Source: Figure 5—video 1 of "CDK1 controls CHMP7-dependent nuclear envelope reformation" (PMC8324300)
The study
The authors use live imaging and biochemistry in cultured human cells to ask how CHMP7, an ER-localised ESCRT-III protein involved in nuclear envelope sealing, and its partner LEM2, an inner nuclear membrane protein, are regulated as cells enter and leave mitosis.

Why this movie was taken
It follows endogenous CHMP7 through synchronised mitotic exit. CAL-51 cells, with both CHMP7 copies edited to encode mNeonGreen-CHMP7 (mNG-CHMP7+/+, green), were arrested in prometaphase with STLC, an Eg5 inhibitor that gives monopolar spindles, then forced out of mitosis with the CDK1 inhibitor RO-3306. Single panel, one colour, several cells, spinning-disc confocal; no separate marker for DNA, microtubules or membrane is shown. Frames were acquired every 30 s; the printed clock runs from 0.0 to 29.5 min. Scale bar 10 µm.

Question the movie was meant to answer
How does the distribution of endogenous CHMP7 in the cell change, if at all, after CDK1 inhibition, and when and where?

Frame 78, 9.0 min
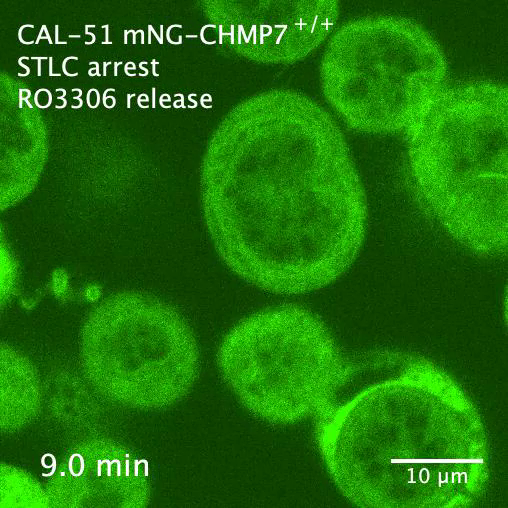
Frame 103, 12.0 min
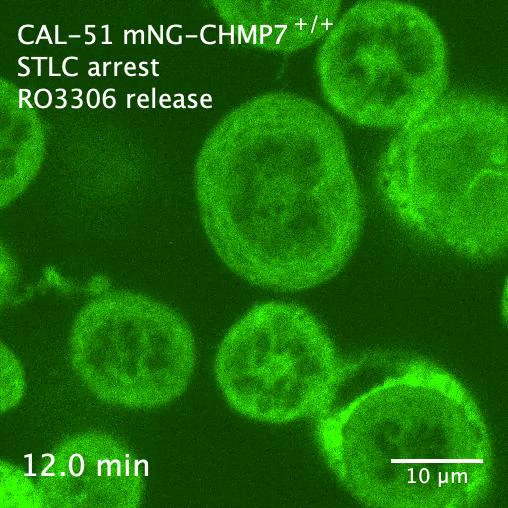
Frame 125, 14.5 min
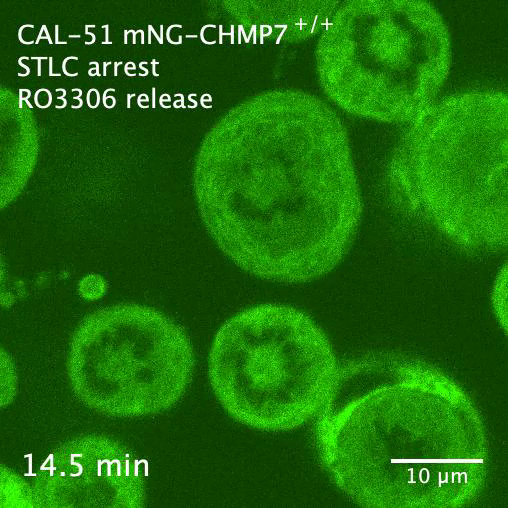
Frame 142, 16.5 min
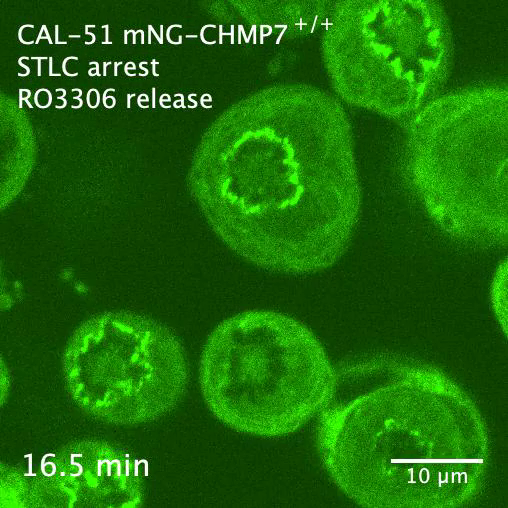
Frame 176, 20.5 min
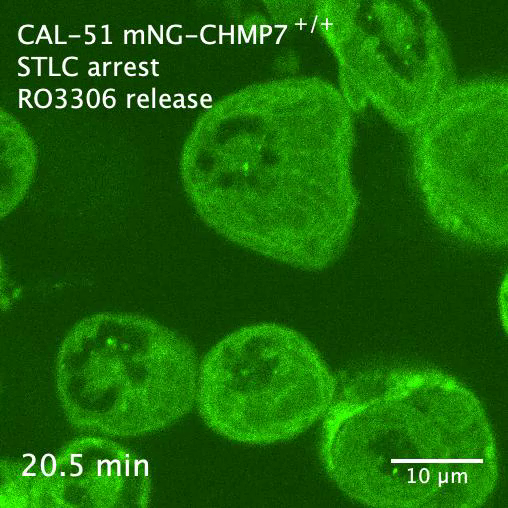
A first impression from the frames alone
CHMP7 assembly starts on one side of the chromosome shell, the side facing the bulk cytoplasm. Seen: the first puncta at about 15.0 min, and the densest beading at 16.0 min, lie on the flank facing the larger cytoplasmic volume in the large oval and lower-left cells. The far flank, near the cortex, is filled last. The upper-right cell also loads unevenly, heavier on its inner and lower flank. The shell is becoming off-centre in the same minutes. Established: LEM2 recruits CHMP7 at the re-forming envelope, and ER sheets supply the membrane. Inference: ER or CHMP7 supply, or a cytoplasmic gradient of phosphatase or CDK1 activity, may set where assembly starts. The shell would then be read directionally and not only from outside to inside. The notes mention this bias in passing but do not explain it.

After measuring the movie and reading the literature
CHMP7 assembly briefly starts on one side
As cells are forced out of mitosis, the membrane-sealing protein CHMP7 lands first on the side of the chromosome cluster facing most of the cell body in three of four measurable cells (no better than chance at that number), for 30-60 seconds; the source paper already reports a furrow-facing start in 13 of 14 cells in a sister experiment.

When a cell leaves mitosis, CHMP7 moves briefly from the ER to the surface of the chromosome mass to help seal the new nuclear envelope. The first reader proposed that, after STLC release, this starts on the side facing the bulk of the cytoplasm.

Three of four scorable cells agree, which chance alone would give about one time in three. The needed tests, volume imaging with DNA and furrow markers and experimental displacement of the chromosome mass, cannot be done on this movie. The eleven-frame window holds only four acquisitions.

In the large oval, all thresholded puncta at 15.5 min lie in the bulk-facing half; this falls to 70% and then 52% as the ring closes. The lower-left cell goes from 90% to 64% to 45%. The upper-right cell is similar but cut by the image edge. The far flank is visible as a dark outline before it lights up, so it was not simply missing. Against this, the lower-middle cell, which the first reader omitted, starts on the cortex side although its shell is clearly off-centre. Measured against the axis the cell later adopts, two of three testable cells agree and the lower-middle cell is again opposite. Random axes often do as well at single frames, especially when only one spot is present.

Other movies give the same mixed answer. One nocodazole cell with a pseudofurrow starts on the furrow face, and one LEM2 cell lights first towards the larger cell body. A centred nocodazole cell forms a complete ring, although its first faint spot is one-sided. Of two HeLa GFP-CHMP7 cells, one begins on the cortex side and the other on both sides.

The paper already describes the behaviour. It states that CHMP7 usually assembles synchronously round the perimeter, but in nocodazole pseudofurrow cells starts at the furrow-proximal face and spreads, in 13 of 14 cells, and it suggests a furrow-directed component. For STLC it describes a wave from the spindle-distal to the spindle-engaged face. Supplements 2 and 3 contain no side information.

Monopolar cells polarise within minutes of CDK1 inhibition, so the bulk side may be the future furrow side; this is inference. ER supply and kinase gradients are untested, and a simple midzone Aurora B gradient would predict the reverse order. What is left as new is small: STLC cells may show the published furrow-side start before a visible furrow, on three of four cells.

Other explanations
1. Chance first site with few cells, one plane and 30 s sampling (0.40). For: 3 of 4 gives p = 0.31; lower-middle and HeLa exceptions; even the centred nocodazole cell begins with a one-sided faint spot. Against: the published 13/14 in furrowing cells.

2. Tilted or drifting shell bringing one flank into focus first (0.12). For: shells move and change shape between frames. Against: both dark flanks are visible at onset in the large oval and lower-left cells and the far flank lights in the same plane 30-60 s later. Not excluded without volumes.

3. More ER or CHMP7 supply on the bulk side (0.05). Untested. Against: the lower-middle cell has similar geometry without the bias.

4. Kinase or phosphatase gradient (0.03). Untested. A midzone Aurora B/CDK1 gradient delays envelope reformation near the midzone (PMC6706241), so its simple version would predict the reverse order. Chromatin-associated CHMP7 is dephosphorylated ahead of the ER pool (Figure 5—figure supplement 2), but that is bulk fractionation with no side resolved.

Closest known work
PMC8324300 (source; opened) is nearest: same protein, cell line and CDK1-inhibitor release, with furrow-proximal initiation then spreading in 13/14 nocodazole pseudofurrow cells. Left as new: only that STLC cells may do the same, on 3 of 4 cells.

PMC5797227 (opened): monopolar cells polarise within minutes of CDK1 inhibition; nothing on CHMP7 in the passages read.
PMC6706241 (opened): midzone Aurora B/CDK1 control of envelope reformation; spatial cue with the opposite predicted sign.
PMC6286407 (opened): CC2D1B times ESCRT-III against ER deposition, which begins at chromatin-disc rims; bipolar cells.
PMC5069351 (opened): origin of the mNG-CHMP7 line; no one-sided start in passages read.
PMC12607486 (review; opened): keyword search gave only reference-list hits.

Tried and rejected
A check segmentation failed on the lower cells (text, touching neighbours). A check: automatic shell centres drifted and edge erosion removed far-flank signal, favouring "near". A check excluded saturated pixels and lost the brightest beads. A check replaced them with a static overlay mask and mask-normalised filtering; it still under-detects very broad rims (lower-middle 17.5 min, upper-right 16.5 min) and checks px of outer-cytoplasm signal in HeLa-b at 17.5 min. A check added thresholds, a wider annulus, a random-axis null and the later chromatin axis; the upper-right later axis failed (length 3 px). Shell centres are hand-placed and were not blinded.

